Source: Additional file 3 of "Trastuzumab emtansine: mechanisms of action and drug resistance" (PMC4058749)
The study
The authors review how trastuzumab emtansine (T-DM1) acts on HER2-positive cancers. T-DM1 is the anti-HER2 antibody trastuzumab linked to DM1, an anti-microtubule drug that is released inside cells after the antibody is degraded. Time-lapse movies of different cell lines accompany the review.

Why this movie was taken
It is one of three movies comparing trastuzumab with T-DM1, each in a different HER2-positive cell line. Here the cells are SNU-216, a human gastric cancer line, grown in culture with 1 μg/mL of either drug. Left panel: trastuzumab. Right panel: T-DM1 (labelled "trastuzumab-DM1"). Images are greyscale, without any described fluorescent marker, taken with a Cell-IQ system. The clock printed in each panel reads 45 min in the first frame and 1013 min in the last usable one. The frame interval and scale are not given. There is no untreated panel. In the last usable frame, vertical streaks fill most of the image below the top strip; this is a file decoding fault, not biology.

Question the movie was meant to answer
How do SNU-216 cells behave over time in trastuzumab and in T-DM1, and does their growth or survival differ between the two?

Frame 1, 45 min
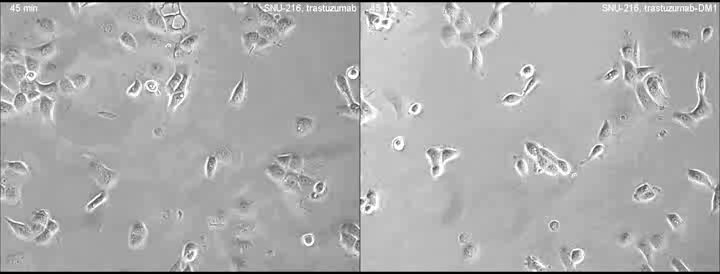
These are SNU-216 gastric cancer cells, an epithelial line that grows attached to the dish and depends to some degree on HER2, a surface receptor that in such cancers feeds growth and survival signals through PI3K/AKT and MAPK. Trastuzumab binds HER2's extracellular domain and can dampen that signalling. With no immune cells described in this culture, antibody-dependent killing should contribute little. T-DM1 binds the same receptor but must also be internalised and degraded in lysosomes before its DM1 adduct can reach tubulin. From other work, DM1 then disrupts spindle microtubules, so cells round up for mitosis, stall and often die. The comparison therefore asks what the payload adds to the antibody.

At 45 min the two cultures are in a similar state. Most cells are flattened, polygonal or spindle-shaped, and sit singly or in small islands with close cell contacts, so adhesion and the cytoskeleton are largely intact. The trastuzumab field starts somewhat more crowded, so growth must be judged against each field's own start. A few compact, refractile cells in both, including two isolated ones under T-DM1, could be mitotic, loosely attached or dying; one frame cannot tell. This early, they probably do not reflect DM1 release, although the timing of drug addition is not stated.

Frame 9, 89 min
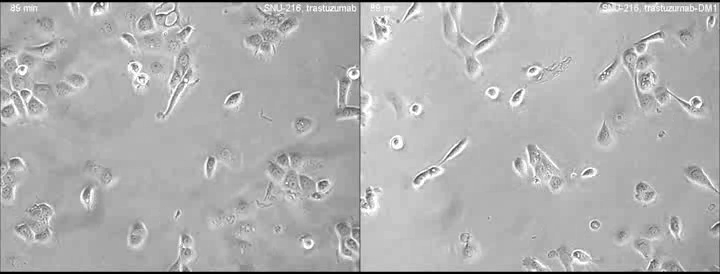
Cells in both drugs are crawling and remodelling their contacts, so neither treatment has yet stopped the actin-driven protrusion, adhesion and contraction that migration needs. Under T-DM1, a cell below the large island has become a teardrop with a broad, flat margin and a narrow tail, a small trio has drawn out into a chain, and the large island has rearranged while staying joined. Trastuzumab-treated cells also change shape, one group extending a long process. These polarised shapes suggest that little active DM1 has reached tubulin, though crawling alone does not prove that microtubules are intact.

Beside an elongated T-DM1 cell, a neighbour is now round and bright, and two compact cells sit together under trastuzumab. Either could reflect mitotic entry or loosened adhesion. The two isolated round T-DM1 cells have neither spread nor visibly divided, making poor attachment or a prolonged mitosis somewhat more likely. No clear growth or survival difference has emerged.

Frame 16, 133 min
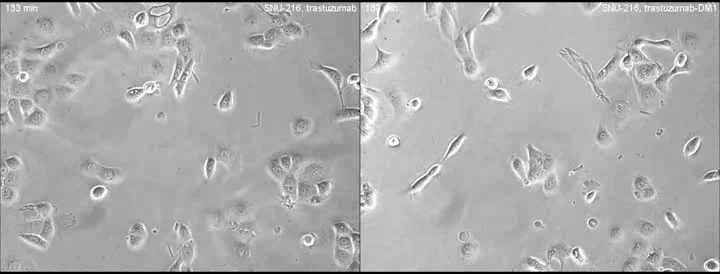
Cells in both drugs are still respreading and pulling on their neighbours, so neither treatment has shut down adhesion or contractility. Under T-DM1, a compact granular cell in the upper island has flattened to expose its nucleus. The tapered cell tethered to that island has shortened and shifted its link, with the round cell still riding on it. The teardrop cell has pulled in its tail, and the chain has stretched further. These changes are reversible and probably reflect ordinary turnover of actin and focal adhesions rather than DM1 poisoning; internalisation and degradation of the conjugate may still be limiting.

Under trastuzumab, one of the two compact cells has apparently respread beside its still-bright partner, favouring transient detachment or recovery after division over death. An elongated cell has rounded up, possibly for mitosis.

The two isolated round T-DM1 cells remain unspread, without clear division or fragmentation. Rounding occurs in both cultures, so no payload-specific arrest or survival difference is apparent.

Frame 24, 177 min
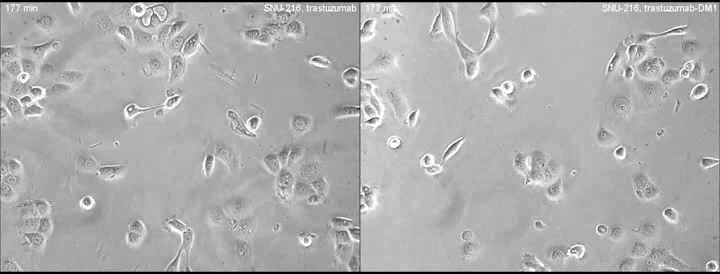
Cells in both drugs are still pulling against each other and changing shape, and one T-DM1 cell may be dividing. The round cell that rode on the tapered cell at the large upper island has given way to two small, bright, touching bodies, as expected at cleavage, although two loosening cells would look similar. The lower part of the stretched chain has contracted into two bright, rounded bodies beside a still spindle-shaped partner. That could be mitotic entry, adhesion release or a first effect of DM1; no arrest can be inferred yet. The lone teardrop cell, by contrast, stays flat with a visible nucleus, and the compact bright cell now lying near it is a separate arrival. Some T-DM1 cells still extend: the forked group at the top has opened, and the upper island has sent out a longer arm. One of the two isolated round cells may have moved and elongated, while the other remains round, so drug-related arrest of both is less likely.

Under trastuzumab, the compact pair has separated but keeps a thin bridge, either a stretched adhesion or a late intercellular link after division. Nearby spindle cells have flattened into the island, and the cell that rounded earlier appears still round. No convincing death or growth difference has emerged.

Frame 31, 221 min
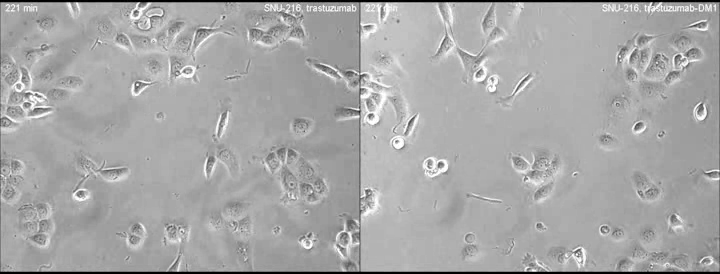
T-DM1-treated cells are still rounding one by one, while others around them keep crawling, so any payload effect is patchy rather than a culture-wide loss of shape. In the former chain, the last spindle cell has apparently contracted too, leaving a tight cluster of bright bodies. A cell at the edge of the left-hand island has also become round. Metaphase-like arrest from early DM1 release is possible, but so is loss of adhesion, because no chromosomes are resolved. Beside the forked group, a small two-lobed body could be a dividing cell or a blebbing one. Nearby, an elongated cell has a broad foot, and the upper island has lost its long arm, so motility persists.

Under trastuzumab, the thin bridge between the separated pair is gone, through rupture or retraction. The cell that rounded earlier is still bright but now lies against processes from neighbouring cells, and several others have elongated. Rounding now seems somewhat more frequent under T-DM1, but sustained arrest and a survival difference remain unproven.

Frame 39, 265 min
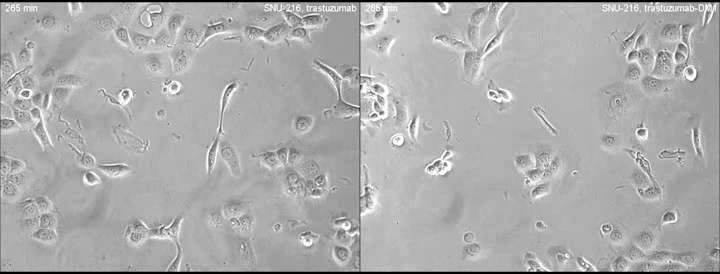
Rounding is still reversible for some cells in both drugs, while the clustered T-DM1 cells have not yet respread. The tight cluster from the former chain has become lumpy and irregular, and the two-lobed body near the forked group is now a ragged clump of several small lobes. Cells just leaving mitosis, tight packing with poor adhesion, or early apoptotic blebbing could all give this outline, so death cannot be read from it. Cells in the left-hand island have also become more compact and bright. Yet a rounded T-DM1 cell outside the large upper island has apparently respread into a spindle, so its rounding was probably not mitotic arrest. At the edge of that island, two compact cells now lie pressed together where two small bright bodies sat at 177 min, which favours a division there.

Under trastuzumab, the bright clump in the left island has given way to flatter cells, with spindle cells reaching outward, and the central cells have linked through a long process. The cell that rounded earlier remains compact, however, and a lone triangular cell has rounded up. Thin, ragged material has appeared in both cultures, probably cell remnants or drifting debris, so it is not evidence of payload-specific killing. No survival difference is shown.

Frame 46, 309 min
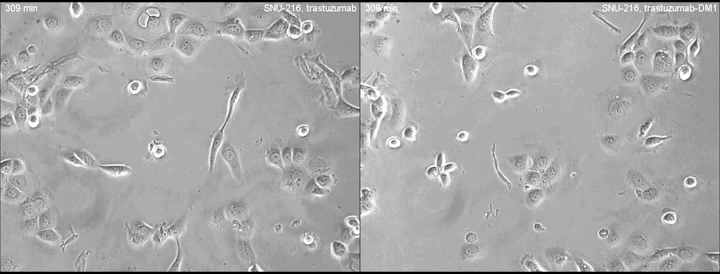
The clustered T-DM1 cells are respreading, so their adhesion and shape control still work. The lumpy cluster from the former chain has opened into about four smooth, tapering cells radiating from a common centre, and the ragged clump near the forked group is now two elongated cells joined end to end. Dying cells would be unlikely to regain such smooth shapes. Re-adhesion or spreading after division fits better, although no cleavage was caught. On the far side, a compact cell has given way to two adjacent tapered cells, possibly daughters, though a neighbour may have crawled in. If they are daughters, some cells still build working spindles, so effective DM1 exposure is probably low or uneven. New isolated round cells have also appeared under T-DM1, so rounding continues.

Under trastuzumab, a flat cell lying alone above the lower island, with a single nucleus, has become a smooth bright sphere, as expected at mitotic entry. The round cell beside the linked pair has apparently flattened against its neighbour, while the lone triangular cell's rounded successor stays compact. Two bright round cells now sit together in the upper group, perhaps after division. The ragged sheets have shifted or vanished, favouring drifting debris. No survival difference is established.

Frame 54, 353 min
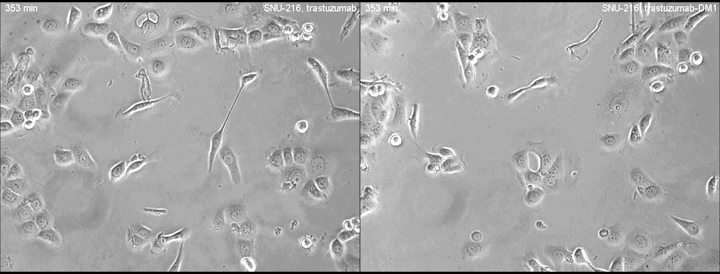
Rounded cells in both drugs are reattaching and spreading, so most of the rounding so far looks reversible rather than a DM1-induced mitotic block. Under trastuzumab, the lone round cell that began as the triangular one has apparently become a spindle with a fan-shaped leading edge. In the linked central pair, the upper cell has crawled away, drawing the connection into a long thin tether: traction at its front is outpacing release at its rear. Part of the spindle pair on the left has flattened.

Under T-DM1, several isolated round cells are gone and spindle cells now lie near some of their places, although the long gap makes identity uncertain and some may have drifted off. One such spindle is tethered to the four-cell rosette, which has compacted. The central island has opened a gap while staying joined at its edges, probably as its cells pull on shared junctions. Bright round cells persist beside the large upper island.

Adhesion and polarity therefore still work in many T-DM1 cells, which weakens the case for widespread early DM1 poisoning. I see no definite cleavage or death, and no survival difference.

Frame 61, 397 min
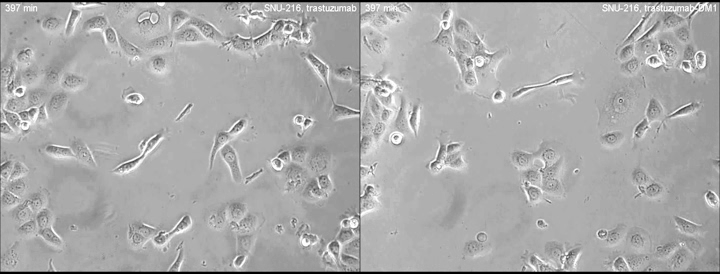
Traction and cell contacts are still being renegotiated in both drugs, and the T-DM1 cells have not lost the ability to spread. Near the very flat T-DM1 cell, where two tapered cells lay together, there are now three: a flattened one showing its nucleus, a compact partner and a spindle trailing a branched process. The bright oval cell beneath the large upper island is no longer in its place, so the newcomer is probably that cell respread, though a division in the gap is possible. Above it, a flat cell at the island's lower edge has contracted into a bright, lobed body, so new rounding continues. The central island has largely closed its opening, suggesting that its cells re-formed contacts. The tether to the rosette has gone, while the two-cell chain has lengthened.

Under trastuzumab, the far tethered cell now lies back against its partners, probably because the tether held and contraction won over front adhesion. The lone cell that was a smooth sphere at 309 and 353 min is now two lobes with a small tail, probably cleaving, though blebbing is possible.

One T-DM1 cell beside the left island has been round since the first frame, more than 350 min, so its state began before or soon after recording and cannot be tied to DM1. No survival difference is established.

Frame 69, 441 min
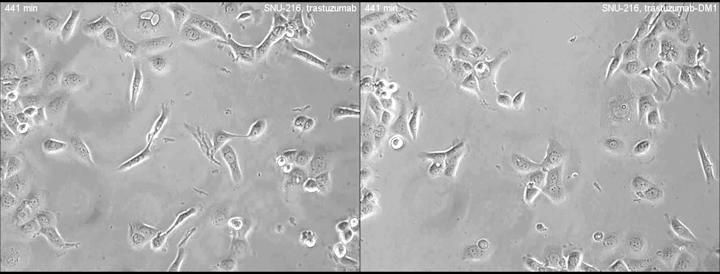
A cell has divided under trastuzumab, while T-DM1 cells are still recovering from rounding. The lone trastuzumab cell that was flat with one nucleus at 265 min, then a sphere, then two-lobed at 397 min is now two smooth, closely apposed cells with visible internal detail. It stayed a smooth sphere for between about 44 and 132 min, an unremarkable time for mitosis. In the nearby island, the bright cell has given way to two small round bodies, perhaps another division, and a flat neighbour has rounded up. Lower in this field, a grape-like cluster of dark lobes covers part of a round cell. That cell has sat unspread in the same place since 45 min and has carried small dark lobes for most of that time, so it was probably already damaged or never attached, rather than newly killed.

Under T-DM1, bright cells at the edge of the large upper island have given way to tapered cells with long processes, by respreading or division. Beside the other upper island, two compact cells now lie where one round cell was, but the long two-cell chain has vanished, so contraction of the chain is as plausible as division. The round cell beside the left island persists, a candidate for arrest or poor adhesion. Payload-specific killing is not evident.

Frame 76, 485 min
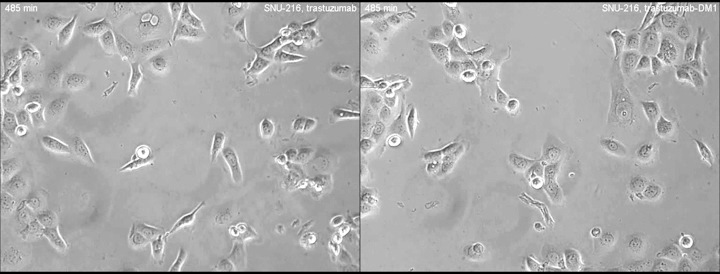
Several T-DM1 cells have rounded up within this interval, as expected if a group of cells is entering mitosis. Bright round cells now sit at the top and lower edge of the island that held the compact pair, at the end of that pair, in the central island and in place of a lower spindle cell that was flat with one nucleus at 441 min. Chromosomes are unresolved and adhesion loss could look the same. The round cell beside the left island persists, but it has been round since the first frame, so it says little about the others. The very flat T-DM1 cell has stretched toward the large island, so spreading and traction still work.

Trastuzumab-treated cells also keep rounding, about as often. One cell of the long spindle pair is now a bright sphere against its partner, and a round cell lower down has become two bodies, probably dividing. Compact bright cells line the left and lower edges. The central tether has broken, leaving the far cell alone and compact. The long-unspread round cell near the lower edge still has a bright core with granular material around it, so it remains a poor sign of fresh injury.

No lasting arrest or payload-specific excess of rounding is shown.

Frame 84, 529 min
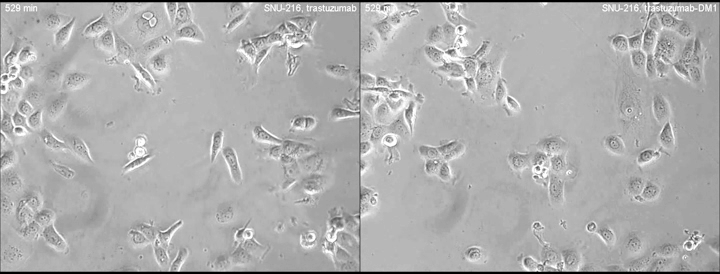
Cells that rounded together under T-DM1 are now taking different paths: some respread, while at least two have become lobed. The round cell in the central island is now a knot of small bright bodies, and the one near the lower edge is a small sphere beside a ragged cluster of dark lobes. Both were smooth spheres 44 min ago, so this is either apoptotic blebbing, perhaps after failed mitosis, or the vigorous surface blebbing that dividing cells can show as they leave mitosis; this frame cannot tell. By contrast, the round cell at the end of the pair has become a spindle, and the one at the island's lower edge has given way to flatter cells. Mitotic stalling therefore does not hold for all of these cells. The round cell beside the left island persists, now round for 484 min since the first frame, still without dividing or breaking up.

Under trastuzumab, the isolated compact cell has elongated and joined the neighbouring island, whose bright cells have flattened. The sphere against its spindle partner is now two stacked bodies, perhaps dividing, though blebbing is possible. Similar sphere-to-lobes changes thus occur in both drugs, and neither arrest nor T-DM1 killing is shown.

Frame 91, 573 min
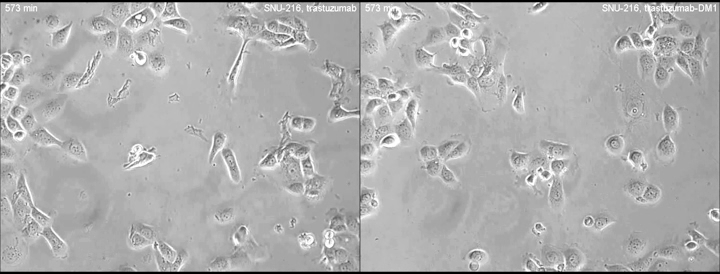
T-DM1-treated cells are moving out of rounding, and one lobed cell now looks like a completed division. Near the lower edge, the cell that was a sphere at 485 min and ragged at 529 min has become two adjoining cells, one compact and bright, one flatter and tapering. In the central island, the knot has opened into two small, tapered bright bodies beside a flatter cell, also consistent with daughters. If so, these cells built working spindles and passed through mitosis in about two hours or less. The cell beside the left island, round since the first frame, is now oval, so its rounding may be ending. Yet rounding continues: compact bright cells cluster in both upper islands, and a lower spindle cell has contracted.

Under trastuzumab, the upper island has sent out a long spindle cell on a thin stalk, and the lower left island has elongated, so traction and polarity persist. The apposed daughter pair remains joined. A cell below the upper group has rounded. Two stacked round bodies near the lower edge may be a division. The round cell with granular material beside them is unchanged and still unspread. Payload-specific killing is not shown.

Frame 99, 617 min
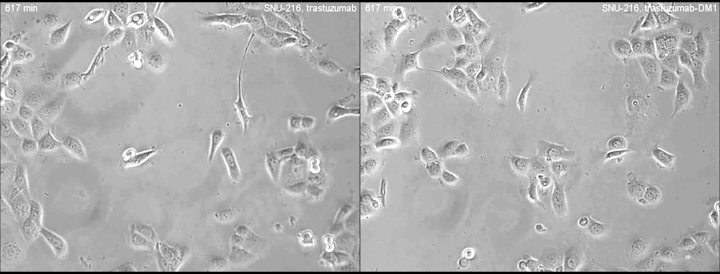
Most of the T-DM1 cells that were rounded at 573 min have respread, and at least one has clearly divided, so the conjugate has not imposed a general mitotic block. Near the lower edge, the two adjoining cells are now both flat, each with its own nucleus, where one spindle cell lay at 441 min. In one upper island, the cluster of bright spheres has given way to small, flat cells with visible nuclei, either respread cells or daughters. The other large island has also flattened, and a neighbouring cell now reaches it. The cell beside the left island is now an elongated, still refractile lens. It remained round for at least 484 min and has come out as one body, so it did not divide. It either slipped out of a long mitosis or was simply poorly attached, and because it was round from the first frame DM1 need not be the cause. Two bright round cells have appeared higher in that island, and a flat cell near the lower edge has become a sphere, so rounding continues.

Under trastuzumab, the stalked spindle cell has crawled further out, drawing its link into a thin tether, while another cell extends from the same island. A bright two-lobed cell in the lower island may be dividing or blebbing, and the round cell below the upper group is now lobed too. The two stacked round bodies have not spread, making a normal division less certain. T-DM1 shows no excess killing.

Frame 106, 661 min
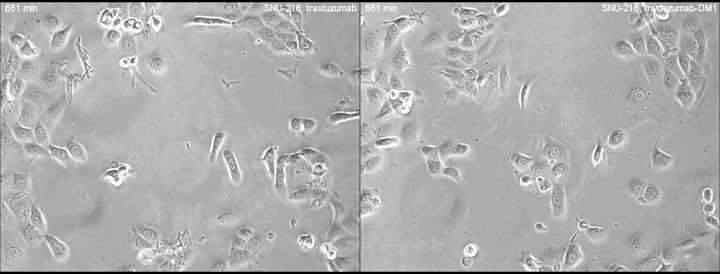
Cells in both drugs remain motile and keep rounding and separating, so the payload still has no visible survival effect. Under trastuzumab, the sphere and its spindle partner have become a knot of bright and dark lobes, which could be blebbing or several cells contracted together. The lobed cell below the upper group is now two small round bodies, probably daughters, since it was a single sphere at 573 min. More cells in the upper group have rounded. The two stacked bodies near the lower edge remain unspread. The stalked spindle cell and its tether are gone, probably through retraction into the island or detachment. The bright two-lobed cell has given way to a smaller rounded body.

Under T-DM1, the oval cell has separated from its spindle partner, and a nearby triangular cell has grown a long, curved process toward it, so polarity and adhesion persist. The trailing cell of the large island has drawn back against its neighbours. The lower-edge sphere is still round, a stage it entered after 573 min. A knot of bright round cells now sits at the edge of the left island, and a new bright round cell in the central island and compact cells at the far edge show that rounding continues, but arrest is unproven.

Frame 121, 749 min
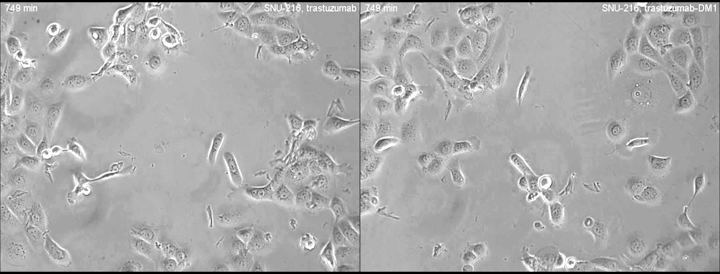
Cells in both drugs are completing divisions. Under T-DM1, the flat, single-nucleus cell near the lower edge was a sphere at 617 and 661 min, two similar bright bodies at 705 min and is now two flatter, spreading cells. Its rounding lasted between about 44 and 132 min, so this cell built a working spindle without a long delay, probably because intracellular DM1 exposure is low or ineffective. Under trastuzumab, a flat cell at the edge of the left island contracted and then became two small, bright, touching bodies, one tied by a thin strand to its neighbour. The daughter pair that formed by 441 min has been prised apart into two separately spreading cells.

The trastuzumab knot seen at 661 min has sent out a long process, so at least one of its cells is alive and adherent. The two stacked bodies near the lower edge have given way to tapered, attached cells, and the ring-like island has respread, though several cells in the upper group are still bright and round.

Under T-DM1, the compact far-edge cells are now tapered, while the triangular cell has lost its long process. The central island has contracted into spindles around a new bright round cell, possibly entering mitosis. Neither lasting arrest nor excess killing is evident.

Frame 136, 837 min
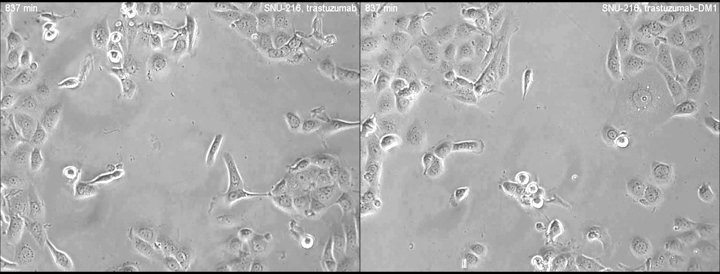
Rounding is becoming more concentrated in one T-DM1 group, but it remains patchy. In the central island, one bright cell stayed round at 793 min while its neighbours were still tapered; by 837 min the group is a cluster of about four spheres. Clustered mitotic entry with impaired spindles would fit DM1, but shared loss of adhesion is also plausible, and earlier clusters like this respread. Beside the very flat cell, a lens-shaped cell contracted and then became a bright sphere against its neighbour. The very flat cell itself has spread more broadly around its nucleus, so it is still adherent.

Under trastuzumab, the two small bodies at the left island's edge have flattened into it, strengthening the case for division. Their spindle-shaped neighbour broke free, and a round cell now beside the former knot may be that cell. The lower island has tightened into a smooth-edged colony, with one cell anchored to it by a thin stalk. T-DM1 may now produce more rounding locally, but neither lasting arrest nor excess death is shown.

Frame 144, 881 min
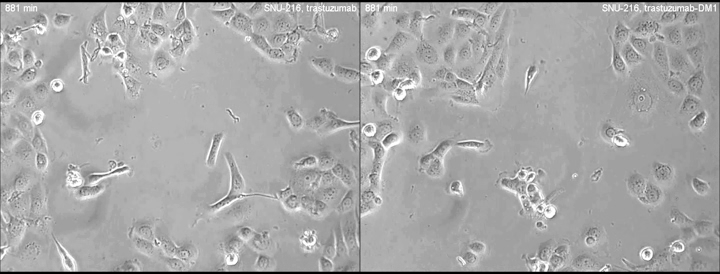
New round cells have appeared in both cultures, as expected if cells are entering mitosis. Under T-DM1 there are about six, mainly by the left islands and at the lower edge; under trastuzumab two smooth spheres now sit at the left island's edge, where flatter cells lay at 837 min. Under trastuzumab, the smooth round cell beside the former knot has become a ragged ball of small lobes, either apoptotic blebbing or the blebbing of a cell leaving mitosis. The ragged ball near the lower edge is not a new injury: it is the round cell that has failed to spread since the first frame, which looked smoother at 793 and 837 min and now has lobes around it again. The lower colony has loosened, while its anchored cell has stretched its stalk and pushed out a broader foot, so traction persists.

Under T-DM1, the central spheres are again partly reversing: several have become tapered or flatter, and one has given way to two small bodies, perhaps daughters. This weakens shared mitotic arrest as the explanation at 837 min. The sphere beside the lens-shaped cell's neighbour is now irregular. Neither arrest nor excess killing is established in either drug.

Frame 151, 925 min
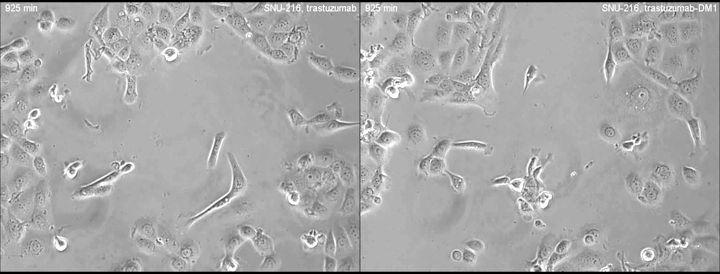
Several cells that were smooth spheres at 881 min have become lobed at the same time in both drugs, so the change is not specific to the payload. By the left T-DM1 islands, at least two bright spheres are now ragged clusters. The sphere beside the flat cell and one of the lower-edge pair are irregular too, while the other lower-edge cell stays round. Under trastuzumab, both spheres at the left edge have become pairs of small bright bodies, one with loose blebs around it. Cleavage with strong blebbing fits the paired outlines, and earlier lobed cells went on to respread or divide; apoptosis after failed mitosis remains possible for the most ragged T-DM1 clusters. Other T-DM1 cells polarise: the central group has fanned into tapered cells with ruffled fronts, and a lone compact cell has become a spindle joined to its neighbours.

Under trastuzumab, the ragged ball beside the former knot has given way to a smoother compact body, so it has not fallen apart. The anchored cell has lost its stalk but stays spread. New bright round cells have appeared below the upper group and near the lower left. Excess T-DM1 killing is not shown.

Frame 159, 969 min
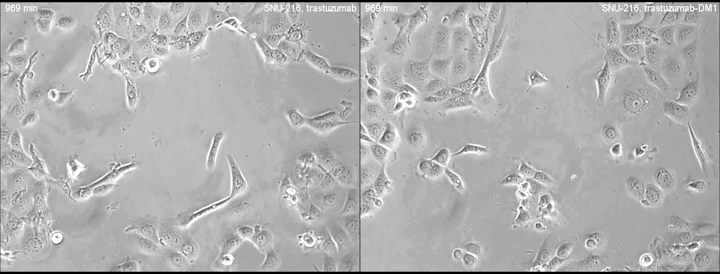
The T-DM1 cells that were ragged beside the left islands have given way to living, attached cells. Both the lower and the upper ragged clusters are now small, tightly apposed cells, the lower ones flat with visible nuclei. Sphere, ragged cluster, then adjoining small cells is the order expected of division with blebbing, though respreading of neighbours could contribute. The bright, lobed knot at the island's edge is a separate group that has been bright and partly rounded since 661 min, and it is the better candidate for failed mitosis, crowding or slow death. Near the very flat cell, the irregular body has become two separate compact bodies with some loose fragments, either a division or a breakup. The lower-edge round cell has stayed round since 881 min, about 88 min, which is no longer than the divisions seen earlier. The lone spindle has become multipolar, so its protrusions still remodel.

Under trastuzumab, one of the left-edge pairs is now a round cell beside a fan-shaped spread one, again favouring division. The left island has sent a long process to the former knot, and a bright, stretched cell now spans the gap between the upper groups. The long-unspread round cell near the lower edge is still lobed, and new lobed bodies have appeared at the lower colony's edge. Neither drug shows clear excess killing.

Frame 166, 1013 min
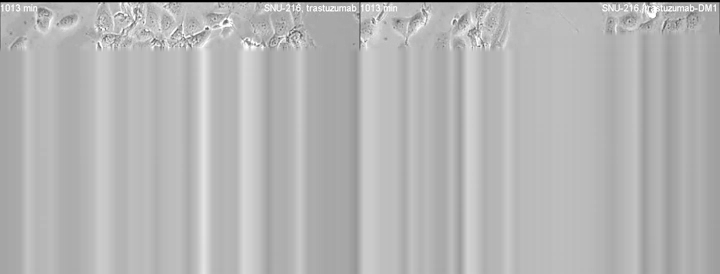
Cells in both drugs are still contracting and reshaping their contacts at about 17 h, but a decoding fault leaves only the top strip readable. Under trastuzumab, the stretched cell between the upper groups is now a small bright body with thin processes on the near island's edge. It probably lost its far anchorage and was pulled back by its own contractility. Under T-DM1, the upper island has drawn into narrower cells with a wider gap beside them, and its separate neighbour still has a tapering tail. A new bright round body sits on the far island, either mitotic or loosening, among flat cells with visible nuclei.

The fates of the long-rounded lower-edge cell and the lobed knot cannot be read. Across the usable movie, completed divisions and repeated recovery from rounding argue against a general DM1 mitotic block. That agrees with other work, in which SNU-216 overexpresses HER2 yet is insensitive to T-DM1, with a half-maximal dose above 10 μg/mL, ten times that used here (PMC5930687; also resistant in PMC11788861). Poor internalisation, slow lysosomal release or drug efflux could explain it; nothing in these images tells which, and later killing cannot be excluded.

